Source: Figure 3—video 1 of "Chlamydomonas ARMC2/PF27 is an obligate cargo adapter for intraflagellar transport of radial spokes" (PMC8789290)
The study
The authors use mutants and fluorescently tagged proteins in the green alga Chlamydomonas reinhardtii to ask how radial spokes, large preassembled complexes of the axoneme, get into flagella, and whether the armadillo repeat protein ARMC2 has a part in it. Intraflagellar transport (IFT) moves protein carriers (trains) along flagella.

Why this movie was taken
To image both proteins live in the same flagellum. The armc2 pf14 double mutant (pf14 lacks RSP3) expresses ARMC2-mScarlet and the spoke protein RSP3-mNeonGreen. Two-colour TIRF; RSP3 already in the axoneme was photobleached beforehand, but some unbleached signal can remain. Panels, left to right: RSP3-mNG (grey), ARMC2-mS (grey), merge (RSP3 green, ARMC2 red). Below each is the kymogram of the whole recording, with time running horizontally and position along the flagellum vertically. White bars under the kymograms mark where out-of-focus frames were removed. Recorded at 10 fps; timer in seconds, 0.0 to 22.4. No scale bar; whether the flagellum is regenerating or full-length is not stated.

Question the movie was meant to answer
How do ARMC2 and RSP3 each move in the flagellum, and how do their movements relate to each other?

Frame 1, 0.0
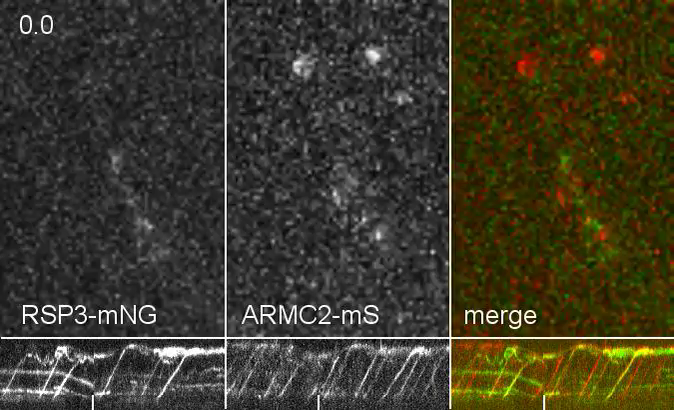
The flagellum is built around an axoneme of nine doublet microtubules surrounding a central pair. Radial spokes project from the doublets toward the pair and help control dynein-driven bending. RSP3 is a core spoke protein, so RSP3-mNeonGreen reports spokes or their precursors. Flagella cannot make protein, so spoke complexes, partly preassembled in the cell body, must enter at the base and reach their docking sites. IFT trains, driven outward by kinesin-2 and back by dynein, could carry them. ARMC2 might link spokes to trains; because the double mutant lacks both native proteins, the tagged versions are the only source of each. Bleaching the RSP3 already in place lets new arrivals stand out.

At the start, the flagellum holds only a few faint RSP3 spots along an oblique line, either unbleached spokes or recent arrivals. ARMC2 spots lie along the same stretch, mostly beside RSP3 rather than on it. A brighter ARMC2 spot further out has no RSP3 partner but lies close to the end of this line, so it is probably near the flagellar tip; others lie off the line and may not belong to this flagellum. One frame cannot show transport, but the kymogram, which covers the whole recording, has sloping tracks of both proteins, some coinciding, and level RSP3 lines from stationary protein. Signal collects at its upper edge, probably the tip, which would make the rising tracks anterograde.

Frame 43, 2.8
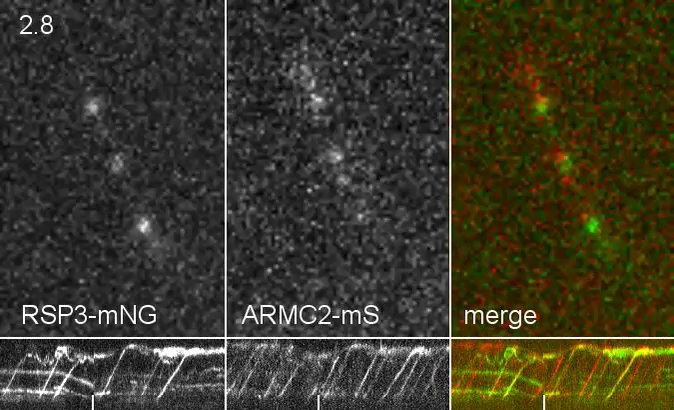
An IFT train is probably carrying ARMC2 and radial spoke material together toward the tip. An ARMC2 spot comes up from the base side from the first frames, overlaps the proximal stationary RSP3 at about 0.4 s, and moves on with RSP3 beside it by 0.8 s; the pair reaches the next stationary RSP3 spot by 1.5 s. RSP3 then emerges further out, with weak ARMC2 on it again at 2.4 to 2.6 s. There RSP3 stops advancing in the distal flagellum, and by 2.8 s ARMC2 lies just tipward of it. ARMC2 was faint in between, so the pairing is not continuously visible.

A second ARMC2 spot sets out around 1.4 s and moves steadily the same way without an RSP3 partner of its own. It leaves the two older RSP3 spots in place, so its overlap with the middle one at 2.8 s is probably just passing. Those fixed spots fit docked spokes. A fainter ARMC2 spot already under way at 0.0 s also moves outward for about 0.6 s without clear RSP3. ARMC2 can therefore travel without detectable RSP3, as expected of an adapter that is not always loaded, though bleached RSP3 would be invisible.

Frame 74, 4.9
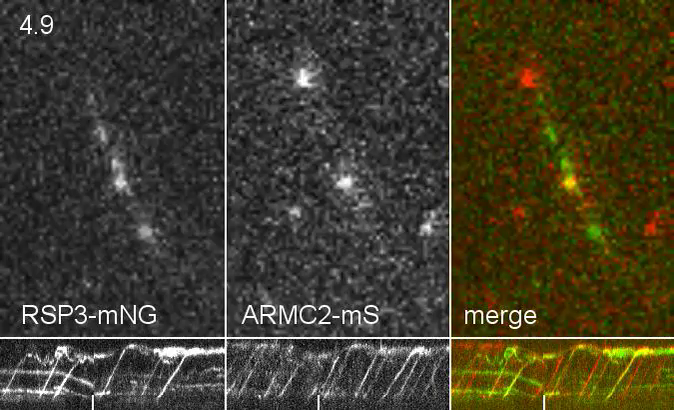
An IFT train now carries ARMC2 and RSP3 outward as one unit. ARMC2 shows briefly near the base at 3.3 to 3.5 s, and at 4.0 s ARMC2 and RSP3 set out from there together, overlapping the proximal RSP3 at about 4.2 s. By 4.5 s the pair has moved ahead, leaving the stationary RSP3 behind, and at 4.9 s the two proteins still coincide just short of the middle fixed spot. This separation from docked RSP3 makes chance overlap unlikely and supports ARMC2 as the link between spoke and train, though co-migration alone cannot show direct binding.

The earlier distal pair has parted, probably because the spoke material came off before the train reached the end of the flagellum. RSP3 holds the place where it stopped until about 3.3 s, while the weak ARMC2 signal keeps moving and joins that near the tip by 3.2 s. RSP3 then shifts irregularly back toward the base without a matching ARMC2 spot, as expected of diffusion rather than the steady run of a train. ARMC2 is noisy and was already present at the tip, so the release is likely rather than proven. The second, apparently unloaded ARMC2 carrier passes this RSP3 and reaches the tip region by 3.8 s without taking it along.

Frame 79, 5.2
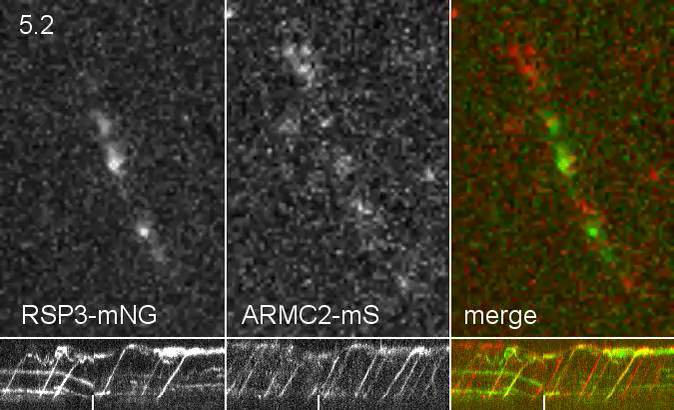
The train carrying ARMC2 and RSP3 keeps advancing and now reaches the docked RSP3 in the middle of the flagellum. Both proteins shift tipward together, and by 5.2 s the moving RSP3 can no longer be separated from the fixed spot, with a now weaker ARMC2 signal overlapping it. This merger alone does not show delivery. The spoke complex could be passing through or could have come off there, and only RSP3 emerging on the far side, with or without ARMC2, would tell. The ARMC2 dimming is within its frame-to-frame flicker, so it is not evidence of release.

More ARMC2 lies behind the pair, just beyond the proximal docked RSP3, from 5.0 s onward. It has no clear RSP3 partner and has not yet made a steady run, so it may be another carrier without visible cargo. ARMC2 near the tip is scattered rather than compact, consistent with unloading or exchange there, but too noisy to follow. The proximal RSP3 stays put, as expected of a docked spoke.

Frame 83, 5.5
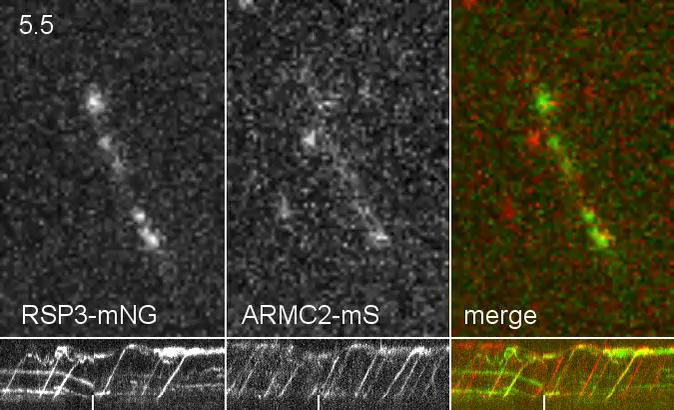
An IFT train has probably carried the spoke cargo past the middle fixed RSP3. The middle signal draws out tipward from 5.3 s, and by 5.5 s a leading RSP3 spot lies beyond a weaker one left at the old position. Its pace resembles the earlier outward runs, so passage fits better than delivery there. ARMC2 is faint during this advance, and its bright spot at 5.5 s lies to one side of RSP3, so continued pairing is uncertain.

A second loaded train appears to be starting near the base. A faint RSP3 spot there moves up from 5.3 s, and by 5.5 s it is brighter, overlaps ARMC2 and lies close to the proximal docked RSP3. RSP3 just beyond that site is too crowded to assign.

The distal RSP3, which had drifted toward the base, now shifts back tipward. This reversal supports diffusion over retrograde transport. ARMC2 near the tip fades in one frame, no more than its usual flicker.

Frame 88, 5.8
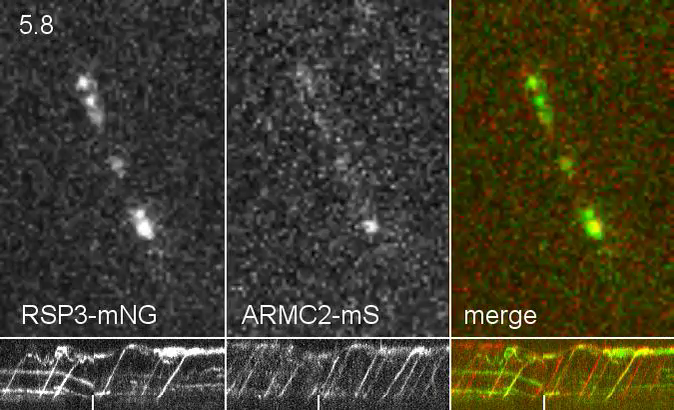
A second train is now clearly carrying ARMC2 and RSP3 from the base. Between 5.5 and 5.8 s the two proteins advance in step at each time point and close on a stationary RSP3 spot just ahead. That spot appeared only at 5.4 s, slightly tipward of where the proximal docked RSP3 had been, so whether it is the same complex is unclear. Shared motion over several frames is stronger evidence for a joint load than the overlap seen at 5.5 s. The brightness of its RSP3 could mean several spoke complexes on one train, but this is a guess.

The earlier train's RSP3 has gone on from the middle docked spot, leaving a stationary signal behind, which supports passage rather than delivery there. It catches up with the RSP3 in the distal flagellum, now three close spots near the tip that cannot be assigned individually. The most distal RSP3 itself moved tipward, fitting continued diffusion. ARMC2 gives only a faint streak along this stretch, so continued pairing remains unproven. The bright ARMC2 spot seen beside the distal RSP3 at 5.5 s did not advance with it and soon disappeared, so it was probably not this train's ARMC2.

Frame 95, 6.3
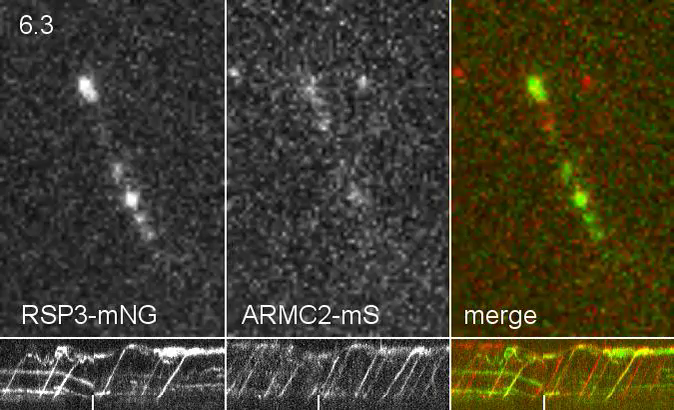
An IFT train carries ARMC2 and RSP3 together past the stationary RSP3 in the proximal flagellum and on toward the middle docked spoke. The bright RSP3 spot advances steadily from 5.8 to 6.3 s without pausing, and ARMC2 stays with it although it ends dim and diffuse. Two weaker RSP3 spots are left behind, one where the stationary spot stood ahead of the train and one nearer the base, close to where the proximal docked RSP3 lay before 5.3 s. Both fit resting protein uncovered as the load passed through, although newly entered protein cannot be excluded for the spot nearer the base, which has no clear ARMC2. This is the clearest joint run so far and fits ARMC2 linking spokes to trains.

In the distal flagellum, RSP3 closes up from separate spots into one elongated spot, so spoke material has probably gathered or paused near the tip. ARMC2 partly overlaps it, while another ARMC2 patch lies behind without clear RSP3. This could be released adaptor or an unloaded carrier.

The middle and proximal RSP3 signals lie slightly closer to the base. A small shift of the flagellum could explain this without undocking.

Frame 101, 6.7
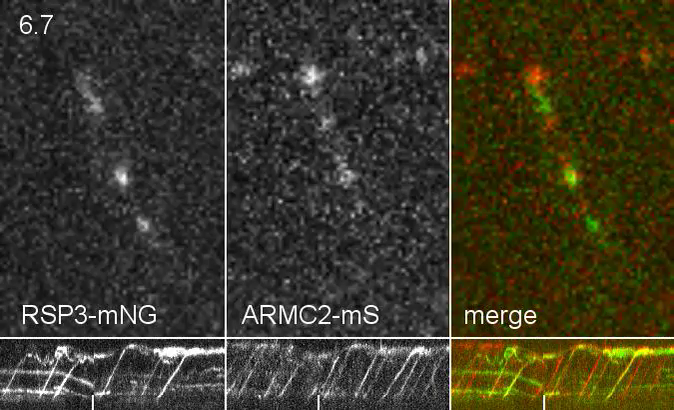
The loaded IFT train reaches the middle docked spoke with ARMC2 and RSP3 still together. At each time point from 6.3 to 6.7 s both proteins step tipward by the same amount, ARMC2 showing more clearly than at 6.3 s. This strengthens the case for a joint load, with ARMC2 probably linking spoke to train. By 6.6 s the moving RSP3 merges with the docked spot, so passage and delivery cannot yet be told apart.

Near the tip, the compact RSP3 spot lengthens and dims, extending toward the base, while ARMC2 brightens slightly beyond it. The two cargo partners are probably separating there, with spoke material dispersing by diffusion, though focus changes could add to the dimming and ARMC2 flickers. A faint ARMC2 patch behind the tip stays roughly in place, so it is not behaving like a moving, unloaded carrier.

Near the base, the trailing RSP3 can no longer be separated from the proximal docked spot, and no new run is evident.

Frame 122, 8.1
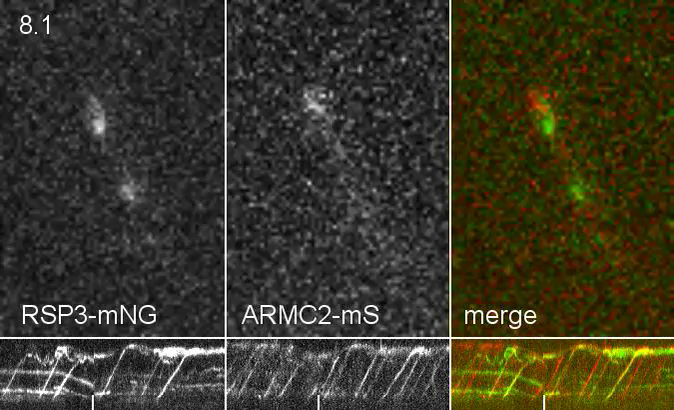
The IFT train has carried ARMC2 and RSP3 past the middle docked spoke and into the distal flagellum. By 7.1 s an RSP3 spot with ARMC2 on it has emerged on the tipward side, while a dimmer RSP3 spot stays at the docking site, no brighter than before the train arrived. This favours passage, although dropping off part of the load cannot be excluded. The pair moves on together until 7.8 s, where it meets RSP3 that had spread back from the tip. RSP3 then stops, and at 8.0 to 8.1 s ARMC2 lies on its tipward side. As in the first loaded run, the spoke material may have come off just short of the end while the carrier went on, but ARMC2 already present there keeps this uncertain.

Both docked RSP3 spots shift baseward by similar amounts up to 7.9 s, and the outermost ARMC2 now lies closer to the base than at 6.7 s, so the flagellum itself has probably moved. The proximal spot nearly vanishes at 8.1 s, perhaps from focus loss rather than undocking.

Correction: the ARMC2 brightening near the tip at 6.7 s did not persist, so it is weak evidence that cargo and adaptor separated.

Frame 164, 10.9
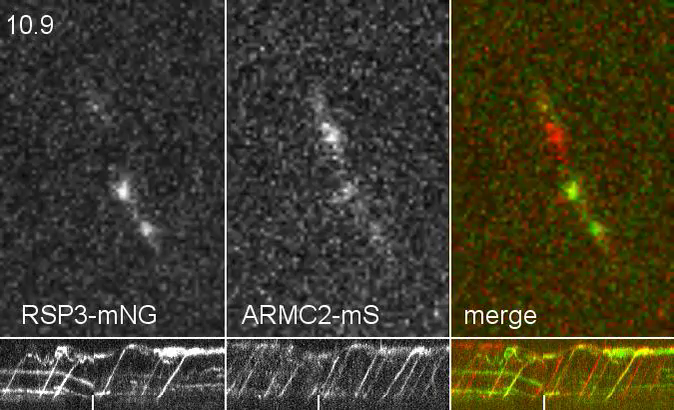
ARMC2 carriers leave the base in quick succession, and one of them brings RSP3. The first sets out at about 8.4 s and runs outward until 9.2 s with no RSP3 of its own; it meets the middle RSP3 only at the end, just before out-of-focus frames were removed, so it cannot be followed further. After that gap a second ARMC2 spot, faint at first and clear from 10.3 s, covers a long stretch by 10.9 s without detectable RSP3. Behind it, ARMC2 and RSP3 rise from the base together at about 10.0 s, pass the stationary proximal RSP3, and are clearly ahead of it by 10.6 s. Loaded and apparently unloaded ARMC2 therefore travel one after another, as expected if ARMC2 rides trains whether or not it holds a spoke.

In the distal flagellum, RSP3 stays behind ARMC2 until 8.3 s, then gathers into a compact spot with overlapping ARMC2 that dims by 10.9 s. Neither protein shows a clear return run, and the dimming could reflect dispersal, bleaching or focus.

The middle RSP3 and, from 8.5 s, the tip RSP3 drift baseward until the gap, and after it the tip RSP3 and a proximal spot both lie further tipward. The flagellum has therefore probably shifted, and the later proximal RSP3 is probably the original proximal spot in better focus, with the middle one now faint.

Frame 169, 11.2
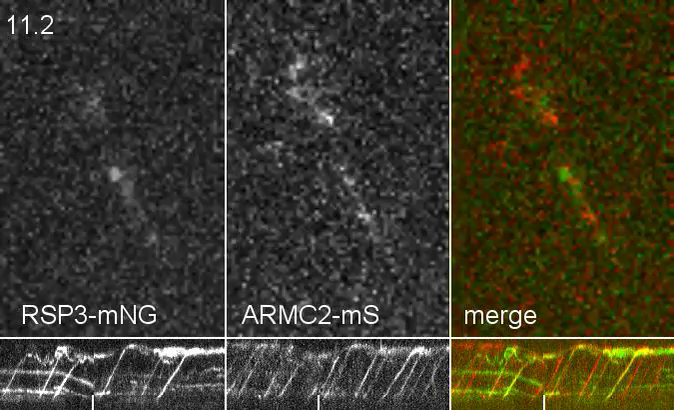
Two IFT carriers are probably running outward one behind the other, the leading one without detectable spoke cargo. From 10.9 to 11.2 s the leading ARMC2 spot and the bright RSP3 spot behind it both advance at each time point and cover about the same distance, so the gap between them is kept. Matching pace fits motor-driven travel for both. The RSP3 spot's own ARMC2 is weak, intermittent and slightly behind it by 11.2 s, so the run itself is clear but continuous pairing is not.

Nearer the base, the RSP3 that had stayed behind dims, leaving a faint, drawn-out signal. The moving RSP3 and tip RSP3 also fade, so focus loss may contribute, but its assignment as a docked spoke is now less secure. ARMC2 brightens just tipward of it at 11.2 s, perhaps another train setting out, though one frame cannot show that. At the tip, RSP3 stays faint while ARMC2 flickers around and beyond it, with no clear return run.

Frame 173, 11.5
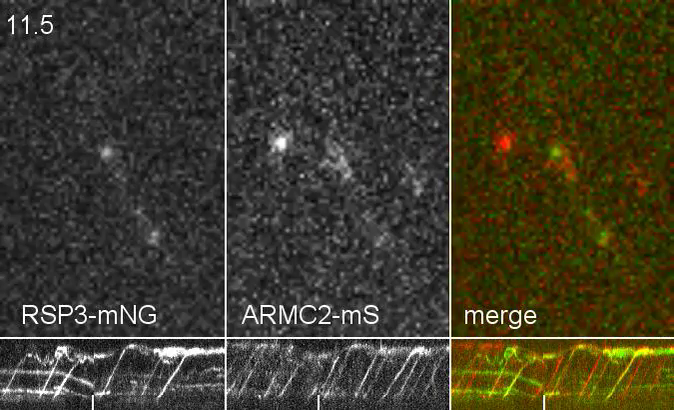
The IFT carrier loaded with RSP3 keeps running toward the tip. Its RSP3 spot advances at every time point from 11.2 to 11.5 s in nearly even steps, as expected for kinesin-2 transport rather than diffusion. ARMC2 on it strengthens, overlapping RSP3 at 11.4 s and, by 11.5 s, forming a short streak from RSP3 back toward the base. This makes continued pairing more likely, though the streak could also hold a second, closely following carrier.

The leading ARMC2 reaches the basal side of the tip RSP3 by 11.3 s, spreads out at 11.4 s and is no longer distinct at 11.5 s. It may be dispersing on arrival, but the tip RSP3 fades as well, so focus loss there is equally plausible.

Near the base, RSP3 brightens again at its old position with faint ARMC2, so it is a stationary complex, docked or waiting. The ARMC2 seen just tipward of it at 11.2 s made no clear run, so a new departure there is unsupported. The bright ARMC2 spot beside the flagellum lies off its line.

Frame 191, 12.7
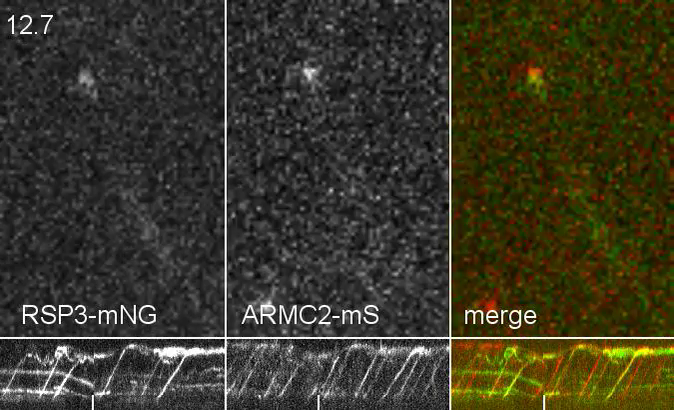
The IFT train completes its run, bringing ARMC2 and RSP3 to the flagellar tip region together. RSP3 moves outward in fairly even steps from 11.5 to 12.4 s, passes beyond the place where the earlier RSP3 cluster had rested, and slows by 12.7 s at what is probably the very end of the flagellum, where ARMC2 collected in the first seconds. That earlier cluster therefore probably lay short of the tip, unless the flagellum has shifted again. ARMC2 is on RSP3 at 11.7 s, almost lost at 11.9 s, and again coincides from 12.0 to 12.7 s. Renewed overlap at each new position makes one shared carrier likely, with the gap probably flicker or focus. No following carrier separates from the earlier ARMC2 streak, so that alternative weakens. The pair remains joined, so unloading has not been seen. Faint ARMC2 just ahead at 12.0 to 12.2 s could be the unloaded carrier that arrived first.

Near the base, compact RSP3 gives way to a faint line along the flagellum, either residual or dispersed spokes or loss of focus; its docking is uncertain. ARMC2 lingers there until 11.9 s without setting out.

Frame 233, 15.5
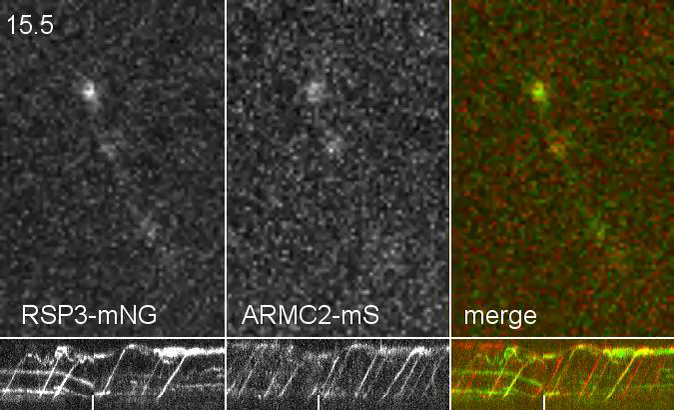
Two IFT trains run outward in succession, and ARMC2 marks both. The first passes along the faint RSP3 line in the proximal flagellum at 13.1 s and advances in nearly even steps to just short of the tip by 15.0 s. No RSP3 spot keeps pace with it beyond that line, so it is probably a carrier without detectable spokes. The second has ARMC2 and a weak RSP3 spot together near the base at 14.2 s. RSP3 then advances steadily to the distal flagellum by 15.5 s, while its ARMC2 nearly fades around 14.8 s and is back on RSP3 from 15.2 s. It probably carries a small spoke load, although pairing is not continuously visible.

At the tip, RSP3 and part of the ARMC2 slip slightly baseward together by 14.5 s, while other ARMC2 stays near the end; the movement is too small to call retrograde transport. The compact, brighter RSP3 there at 15.5 s overlaps ARMC2, which may now include the first train's, so unloading remains unproven. The proximal RSP3 line varies in sharpness, leaving docking there uncertain.

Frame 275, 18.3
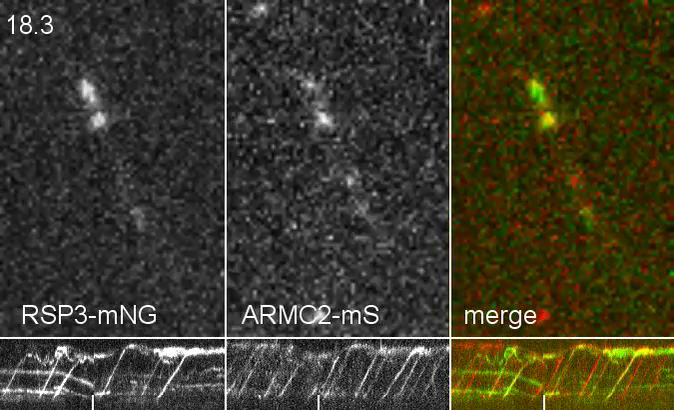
An IFT train carries ARMC2 and RSP3 together along almost the whole visible flagellum, the most continuous joint run so far. Both leave the base by 15.9 s, coincide at every time point and advance in nearly even steps until they lie just behind the tip RSP3 at 18.3 s. Such sustained pairing makes chance overlap very unlikely and fits ARMC2 linking spokes to motor-driven trains. A second ARMC2 spot, clear at 17.8 s, moves outward at similar pace by 18.3 s without matching RSP3, so it is probably an unloaded carrier.

The preceding weakly loaded train reaches the edge of the tip signal by 15.9 s with both proteins. Tip RSP3 then lengthens, and from 16.3 s a separate RSP3 spot sits behind it, with ARMC2 on it from 16.4 to 16.8 s. Either the train stalled just short of the tip, or spoke and adaptor slipped back from it together. ARMC2 then fades there, and by 17.3 s RSP3 has moved slightly baseward and spread. Spokes and adaptor have probably parted at this point, although flicker could hide remaining ARMC2. Most ARMC2 favours the tipward end of the RSP3 signal. Neither protein makes a clear return run.

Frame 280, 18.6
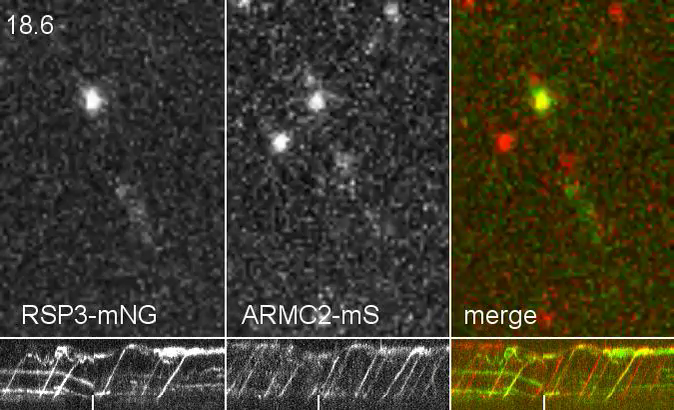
The loaded IFT train enters the tip region with ARMC2 and RSP3 still together. ARMC2 advances in even steps from 18.3 to 18.6 s without slowing, and RSP3 stays with it as the gap to the tip RSP3 closes. By 18.6 s all the compact RSP3 forms one bright spot with ARMC2 on it. The train's advance explains only part of this merger, because the outermost RSP3 signal also disappears. Spoke material there has probably diffused back to meet the train, although dimming could contribute. Arriving and older spokes can no longer be told apart, so unloading is not shown. Faint ARMC2 remains just tipward of the spot without clear RSP3, perhaps adaptor that has parted from its cargo.

The second ARMC2 carrier keeps moving outward at about the same pace, though it is diffuse, and no RSP3 spot moves with it. The faint proximal RSP3 line stays behind, which strengthens the reading of a carrier without detectable spokes. The bright ARMC2 spot beside the flagellum at 18.6 s lies off its line and is not part of this traffic.

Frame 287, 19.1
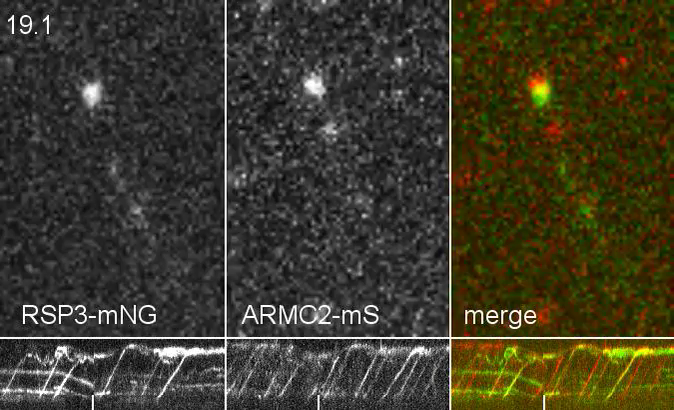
The loaded IFT train slows and comes to rest at the flagellar tip with ARMC2 and RSP3 still largely overlapping. At 18.7 s they coincide. Both signals then shift tipward, ARMC2 somewhat further, so by 19.1 s ARMC2 covers the tipward side of the spot and RSP3 the basal side. This offset is smaller than either spot, and older RSP3 and the faint ARMC2 seen ahead at 18.6 s contribute to both signals, so it does not yet show that spoke and adaptor have parted. A rest at the tip before cargo and train go their ways would be expected, since IFT complexes in other Chlamydomonas recordings dwell there for more than a second before leaving (PMC5662288).

The second ARMC2 carrier keeps running outward, closing on the tip, while the first has slowed, as expected at the end of its track. No RSP3 spot accompanies it, and the faint RSP3 line remains behind, so it still looks unloaded. Weak ARMC2 farther back may be another carrier, but is too faint to follow reliably.

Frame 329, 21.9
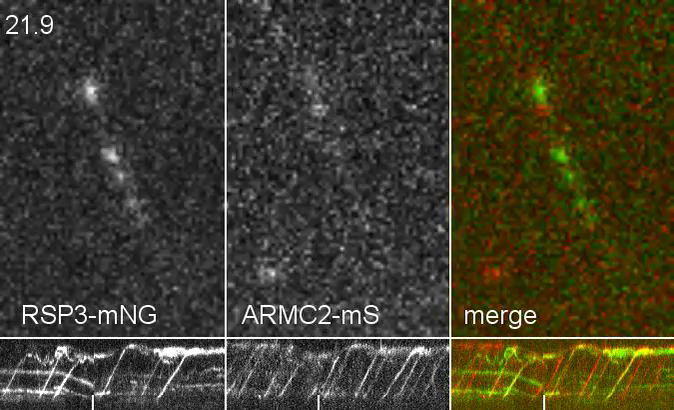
An ARMC2 carrier without detectable spoke cargo runs from the proximal flagellum to just behind the tip RSP3. Its ARMC2 is faint near the base at 19.9 s, clear at 20.5 s, and advances in nearly even steps until 21.9 s, as expected for an IFT train. It passes the RSP3 spot that appeared ahead of it at 20.5 s and leaves it almost in place. That RSP3 brightens around the crossing, but ARMC2 moves on alone, so delivery is unsupported. Passing ARMC2 evidently did not collect this spoke material, perhaps because it is already docked. More RSP3 becomes distinct behind it by 21.9 s, from local movement or better focus. Before this run, a much fainter ARMC2 track climbs through the middle of the flagellum from about 19.4 to 19.9 s, probably the weak carrier suspected at 19.1 s, also without RSP3.

The previous unloaded carrier joins the tip signal by 19.5 s, when ARMC2 and RSP3 overlap broadly again. Afterwards ARMC2 there fades strongly while dimmer RSP3 persists, so adaptor has probably dispersed and left spokes behind, although bleaching or focus could contribute. No clear return run is seen.

